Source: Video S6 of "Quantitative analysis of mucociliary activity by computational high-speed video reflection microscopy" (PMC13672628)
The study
The authors grow human nasal epithelial cells, from healthy volunteers and people with primary ciliary dyskinesia, at the air-liquid interface until they make mucus and beating cilia. They film light reflected from the air-exposed mucus surface with a high-speed camera: flat spots look bright, sloped spots darker. Individual cilia are not resolved.

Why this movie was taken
It is one of the example movies of mucus-related situations in these cultures, described from healthy cultures; the donor is not stated for this movie. Single greyscale reflection view, no fluorescence. Dry puffball spores, blown onto the mucus as tracers, are the dark spots. The blue band is an added overlay; a printed label calls it a channel with a thicker mucus layer than its surroundings. Scale bar 100 µm. Transport recordings in the study ran 5 to 10 s at 10 to 30 frames per second, but this movie's timing is not stated and no clock is printed.

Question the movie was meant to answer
How do the spores and the mucus surface behave over time, inside the shaded band and outside it?

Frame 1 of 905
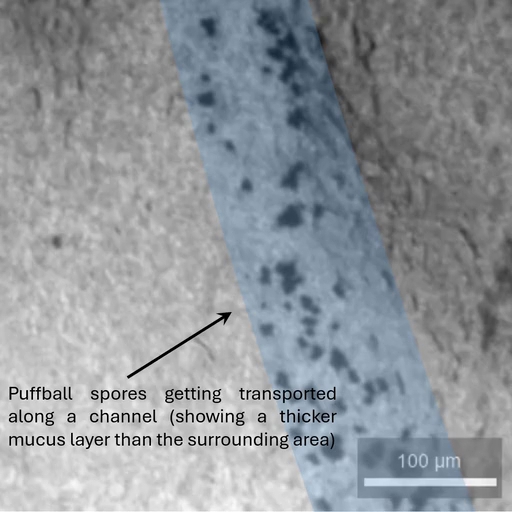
This is a human nasal epithelium grown at the air-liquid interface, where secretory cells supply mucins and multiciliated cells beat in a thin watery layer beneath the mucus. In healthy airways, cilia push the mucus with their tips on the forward stroke and bend back through the thinner fluid. When neighbouring cells beat in a coordinated direction, the mucus and anything stuck to it travel together. The movie tests whether that happens here, with dry puffball spores as passengers, and whether transport differs between the labelled channel of thicker mucus and its surroundings.

At the start, the mucus carries nearly all its spores inside the channel, roughly 100 µm wide. Many spots are about 10–20 µm across, against about 3.5 µm for a single puffball spore (PMC8827335), so they are probably clumps. Several line up along the channel, while the surrounding surface holds only an occasional candidate spore. Flow may have gathered them there, but uneven deposition or better retention by thick mucus could do the same. Outside, a fine mottle covers the view; one frame cannot say whether it is material in the mucus, standing relief over the cells or image background. Darker streaks along one flank suggest slopes or folds where the layer changes thickness. A single frame cannot show transport or beating.

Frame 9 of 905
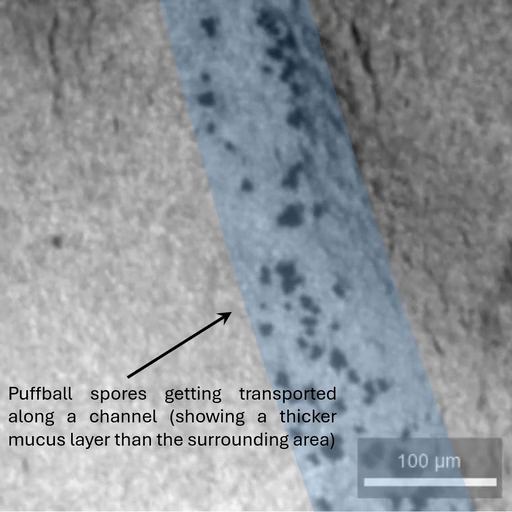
The mucus surface is being reshaped without yet carrying its passengers any detectable distance. The spore clumps in the channel, and the lone dark spot outside it, show no shared displacement above about 0.1–0.2 µm, while the relief around them changes. A dark streak outside the channel disappears, another fades on the far flank, and new ones deepen on both sides. Because reflection darkens where the surface tilts, these are probably short-lived slopes raised by cilia beating underneath, although one change of pattern cannot establish a beat or its frequency. A few faint spots inside the channel also vanish while the solid clumps persist, so those were probably surface slopes too, not spores.

The streaks beside the channel that I read as folds are therefore at least partly transient ripples. After an identical opening pair of frames, they grow and fade gradually over the next few, so the movie follows the ripple smoothly. A stretch this short cannot exclude slow transport.

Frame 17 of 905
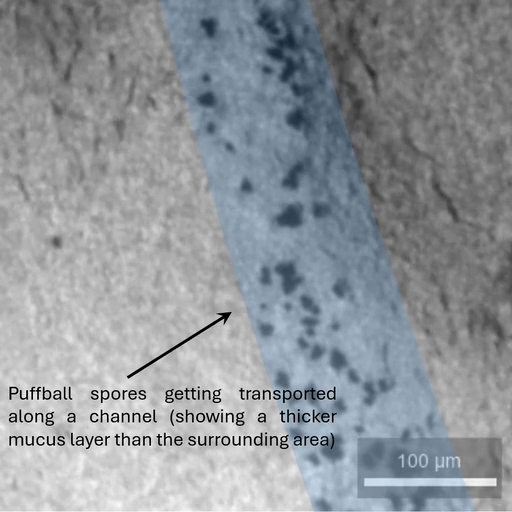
Patches of this epithelium are probably raising and releasing the mucus at different moments, while any net movement of the layer is still too small to separate from the ripple. On the darker flank, a streak beside the channel first darkens, then shortens and fades. A second, barely visible at first, grows into a sharp line over 30 µm long roughly 100 µm farther along. On the opposite flank, one long streak gives way to several short ones.

Each streak spans several cell widths, so it probably reflects neighbouring ciliated cells acting together, or a stiff mucus sheet buckling over them. The handover could be a travelling wave or separate patches beating out of step; these few views cannot decide.

Relief also flickers among the spores, yet the clumps keep their spacing and have shifted on average by only about 0.1 µm. Most of the surface motion is therefore local and reversible so far, and transport along the channel is not yet established over this short stretch.

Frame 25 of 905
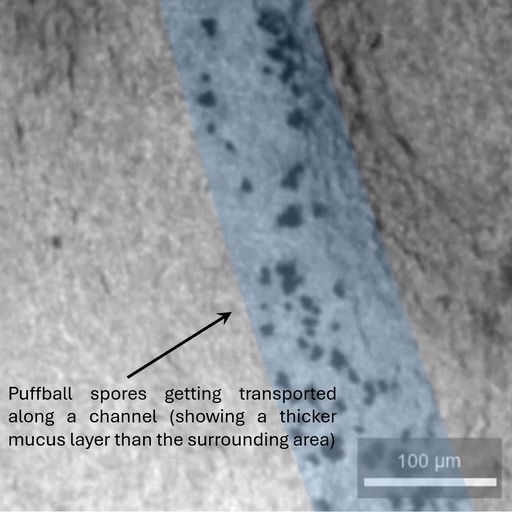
Mucus beside the channel keeps buckling and relaxing at particular sites, and its passengers now give a first hint of transport. On the darker flank, the sharp streak from the last view fades almost in place, while another darkens between it and the earlier, vanished one, then lingers as it shortens. A single ripple passing steadily along the flank would not readily produce a new streak behind the old one, so separately moving patches now look somewhat more likely, though a second ripple or sparse sampling could mimic them.

Several folds run roughly along the channel, and the ragged dark border close to its edge persists and deepens. That border could be a lasting slope where thick mucus meets thin, with cilia-driven ripples added to it.

Fine lines also appear between the clumps on the channel's darker side, so its mucus surface is deforming too. Nearly all the tracked clumps now lie 0.1–0.4 µm farther toward the scale-bar end, and the lone outside spot about as far. Each shift is near the noise made by passing surface slopes, but the shared direction suggests that slow carriage has begun to show.

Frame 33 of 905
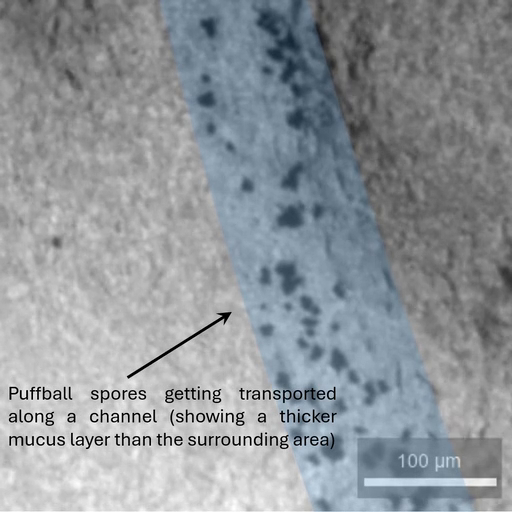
The mucus on the darker flank is relaxing while the surface inside the channel takes up more of the visible deformation. The sharp fold outside the channel is lost early, and by the end most of the long folds there have given way to fine mottling. Meanwhile, short lines darken within the channel, chiefly between the clumps and its darker side. Cilia beneath the thick mucus are probably deforming it too, although recoil of a connected mucus sheet could produce a similar change.

The dark border also breaks up along much of its length, leaving the strongest patches at one end, so less of it is a lasting thickness step than I suggested. A smudge beside one upper clump dissolves into mottling, so it was probably surface slope rather than a spore.

The clumps keep their spacing and creep on: nearly all have now moved toward the scale-bar end, by about a third of a micrometre on average, and the lone outside spot by a similar amount. The surface is vigorously active, yet one round of rippling moves the gel by only a small fraction of a clump's width.

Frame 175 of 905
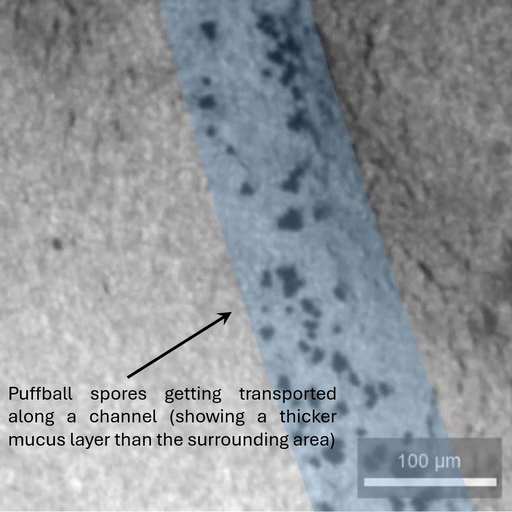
The mucus in the channel now shows clear net transport. Over several rounds of rippling, the spore clumps have shifted together by roughly 2.5 µm, approximately along the channel toward its scale-bar end. They largely keep their spacing, suggesting that they ride a connected mucus gel rather than slide over it separately. The lone spot outside moved about 1.6 µm in a similar direction, so the mucus there is probably carried too, more slowly. Shared drift of the view is an unlikely cause, because the fine background mottle stays put, even between the clumps; it therefore belongs to the cells or the image rather than to the moving mucus.

Folding keeps recurring on the darker flank: the border beside the channel deepens again, buckles into curved folds and relaxes to mottling. Most of the surface motion is therefore back-and-forth, with only a small forward residue each cycle. Weak coordination between ciliated cells could explain such slow progress.

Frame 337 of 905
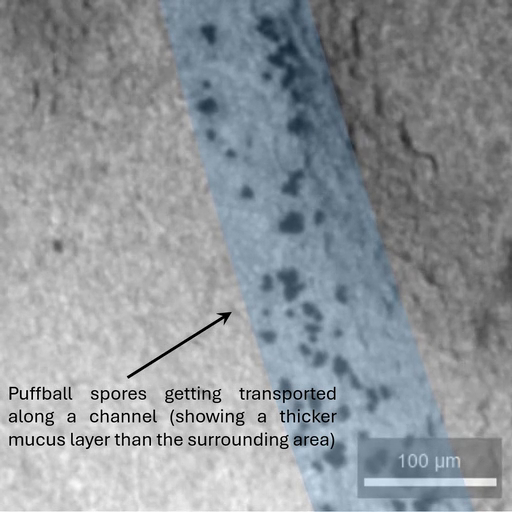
The mucus gel in the channel keeps creeping the same way at a similar per-frame rate, so the transport persists. The spore clumps have moved together by another 2.4–3.1 µm along the channel toward its scale-bar end, with local spacing essentially unchanged. The lone outside spot has advanced about 1.4 µm in a similar direction. Its recurring lag makes slower carriage outside more likely, though one spot cannot stand for all the surrounding mucus.

Folds on the darker flank now look more organised than I judged earlier. One fold near the channel edge lengthens, slides roughly 25 µm in the clumps' direction and fades as another rises about 30 µm farther along, where a similar fold stood about 28 frames before. This favours short travelling ripples that are handed on between recurring sites, rather than one long wave or wholly separate patches. Coordinated ciliary beating probably drives them. The ripple outruns the mucus by tens of times because each passage mostly tilts the surface and returns it, leaving a far smaller net advance.

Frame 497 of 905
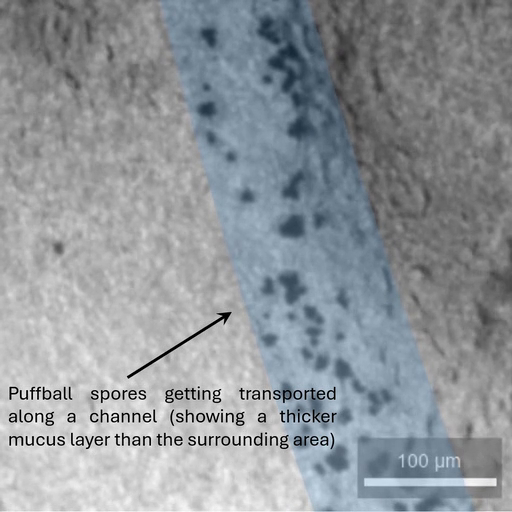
The mucus gel in the channel is still being carried steadily. The spore clumps have moved another 2–3 µm toward the scale-bar end at about the earlier per-frame rate, bringing the total to roughly 8 µm. Neighbouring clumps keep their arrangement, as expected if the gel spreads many small ciliary pushes, but the row as a whole is bending. Upstream clumps on the brighter side head almost straight on, while those farther downstream veer toward the darker flank. The two groups have now separated sideways by about 3–4 µm, so local ciliary direction probably differs along the channel and gently shears the gel. The lone outside spot moved about 1.6 µm the same way and still lags, although it is only one marker.

On the darker flank, the mucus nearly smooths out, buckles into several folds over more than 100 µm within about eight frames, then relaxes. One long fold near the channel shortens and fades almost in place, and another reforms close to where one stood at the previous view. My travelling-ripple reading is therefore less secure: folds may recur at preferred sites, perhaps where neighbouring ciliary patches compress the gel. Repeated buckling without faster transport suggests most deformation is still recovered.

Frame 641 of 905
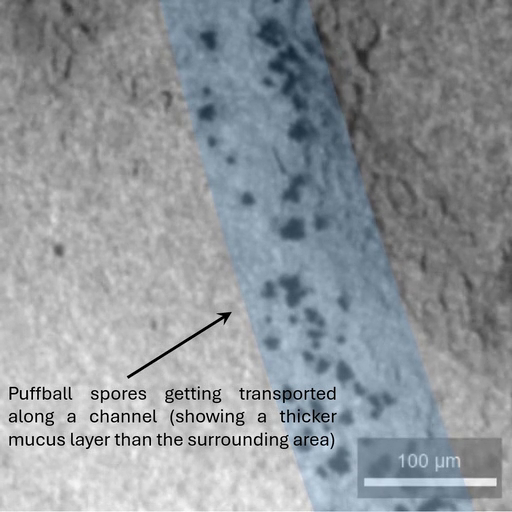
The thick mucus keeps carrying its spores down the channel as one connected gel: the clumps advance about another 2.4 µm toward the scale-bar end, at a similar per-frame rate, for roughly 10 µm in all, and a further clump starts to enter from the upstream end. The lone outside spot gains only about 1.6 µm. Uniform drift of the whole view cannot create this recurring lag, so the channel mucus really does move relative to that spot, although one marker cannot represent all the thinner mucus.

On the darker flank, a curved fold near the channel edge darkens, slides roughly 15 µm the clumps' way and fades. About 32 frames later, a similar fold and the looped relief below it reappear in nearly the same places, whereas halfway between, the relief was close to its opposite. My choice between travelling ripples and fixed sites was therefore too strict: short-range waves probably recur over the same ciliated patches. If that repeat is the true cycle, each one leaves only about half a micrometre of net advance, so most of the deformation is recovered.

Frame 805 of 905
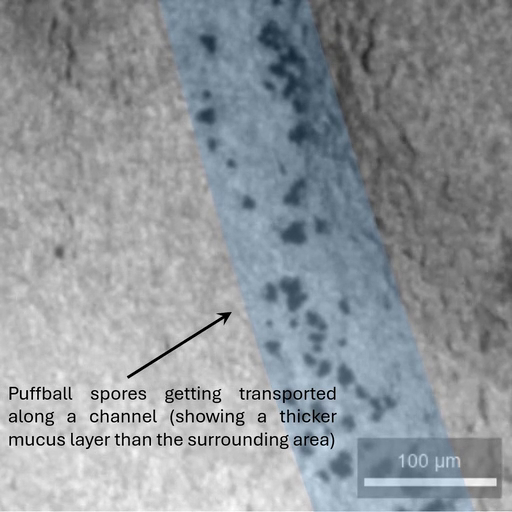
The mucus transport is in a steady state: the spore clumps creep another 2.8 µm or so toward the scale-bar end, reaching about 13 µm in all. The gel shows no sign of tearing or speeding up. Neighbouring clumps keep their arrangement, but the row goes on bending: upstream clumps have gone almost straight, while the most downstream ones have moved more than 5 µm sideways toward the darker flank. The lone outside spot gains roughly 1.7 µm, so it still travels at about 0.6 of the channel's pace. Thicker mucus may average the push of more cilia, or the cilia beneath it may be better aligned; neither can be tested here.

On the darker flank, a curved fold slides about 15–20 µm in the clumps' direction and fades. Its neighbourhood smooths, and a near-matching pair of folds returns after about 28 frames. This strengthens the case for short-range waves recurring over fixed ciliated patches, with about 0.5 µm net advance per visible repeat. Sparse sampling of a faster beat could in principle make such a repeat by aliasing, but the relief develops smoothly from frame to frame and always moves the same way, so aliasing looks less likely.

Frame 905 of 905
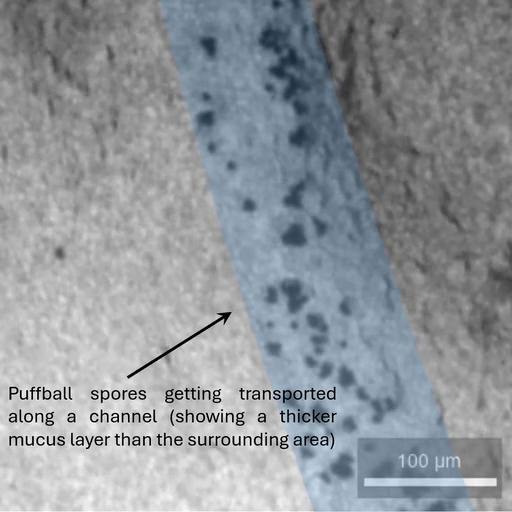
The thick mucus creeps on as one gel to the end, its spore clumps advancing about another 1.5 µm toward the scale-bar end, for nearly 15 µm in all, with neighbours keeping their arrangement. The lone outside spot gains about 0.9 µm, still roughly 0.6 of the channel's pace. Transport is therefore steady and faster in the channel, as far as one outside marker can show.

On the darker flank, a short fold lengthens, slides the clumps' way and fades. About 32 frames after the start of that sequence, it and a smaller fold nearer the channel have returned to nearly the same places. This supports short waves recurring over fixed ciliated patches, with most deformation reversed each time, whether by elastic recoil or by the cilia's own return. Fine lines also shift beside the clumps, so the channel gel flexes as it travels.

If the movie spans 5–10 s, the repeat would be about 3–6 Hz. That would suit cultured nasal cilia, reported at 2–5 Hz at room temperature and 5–17 Hz at 37 °C (PMC12193728), and transport would be only 1.5–3 µm/s. However, the movie holds more distinct views than 10 s at 30 frames per second would give, so that duration is only a guess.

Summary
In this nasal epithelium, ciliated cells probably drive the mucus from below, and the gel carries the spores as passengers. From frame 1 to 905, the channel's spore clumps move about 15 µm (13.4–15.6 µm) toward the scale-bar end, at a nearly constant 1.6 µm per 100 frames. The movement is steady from the start and merely too small to stand out from the ripple in the first 20 or so frames. Neighbouring clumps keep their spacing, as expected of a connected gel, while their paths fan gently along the channel. The lower kymograph tracks fade partly because clumps slide sideways off the sampled line.

Meanwhile, folds rise and relax on both flanks, most strongly on the darker one, and fine lines cross the channel. The relief returns after about 30–34 frames in most regions, leaving about 0.5 µm of net advance per repeat. Most deformation is therefore reversed each cycle, by elastic recoil or by the cilia's own return stroke. If the movie lasts 5–10 s, transport is about 1.5–3 µm/s, but its real timing is unknown.

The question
The movie answers this partly. Inside the band the answer is clear: frames 1, 175, 641 and 905 and the kymograph show slow, steady, shared transport along the channel. A further clump enters from the upstream end by frame 641. Outside, the one trackable spot persists throughout and moves about 9 µm in a similar direction, about 0.6 of the channel's advance. The view itself does not drift: the fine mottle and the sites of folding stay put while the spores move. One spot still cannot represent both flanks, and none was tracked on the darker one. The surface ripples in both regions, with the most conspicuous folds on the darker flank (frames 25 and 641), though the overlay mutes contrast inside the band. The movie does not show that thickness causes faster transport, and reflection does not measure thickness here.

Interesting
1. Ripples run the same way as the spores on both flanks and in the channel, but tens of times faster than the mucus, a ratio that needs no clock. In animal tracheae the waves also run with the mucus, but outrun it only 4–8 times in mammals (PMC8827335), so transport here looks weak for its ripple activity. Confidence is moderate for direction and low for the exact ratio, because folds also recur at fixed sites. Filming faster at known timing, with cilia imaged simultaneously, would test this.

2. The surface flickers more at the upstream edge than at the downstream edge of most channel clumps (9 of 11), although three differ little and the outside spot shows no such bias. Clumps may locally stiffen or pin the gel, or tilt its surface, and so block ripples arriving from upstream. Confidence is low to moderate. Uniform beads of several sizes would test it.

3. Clumps fan out in direction: upper ones on the brighter side go almost straight (about 0–5° on the scale where the channel lies at 17°), middle ones follow the channel (17°), and the most downstream ones overshoot toward the darker flank (24°). That leaves about 6 µm of sideways separation over some 230 µm, so local ciliary alignment may steer and gently shear the gel. Confidence is moderate for the fanning and low for its cause. Dense tracer tracking, followed by basal-foot staining for cilia orientation, would test it.

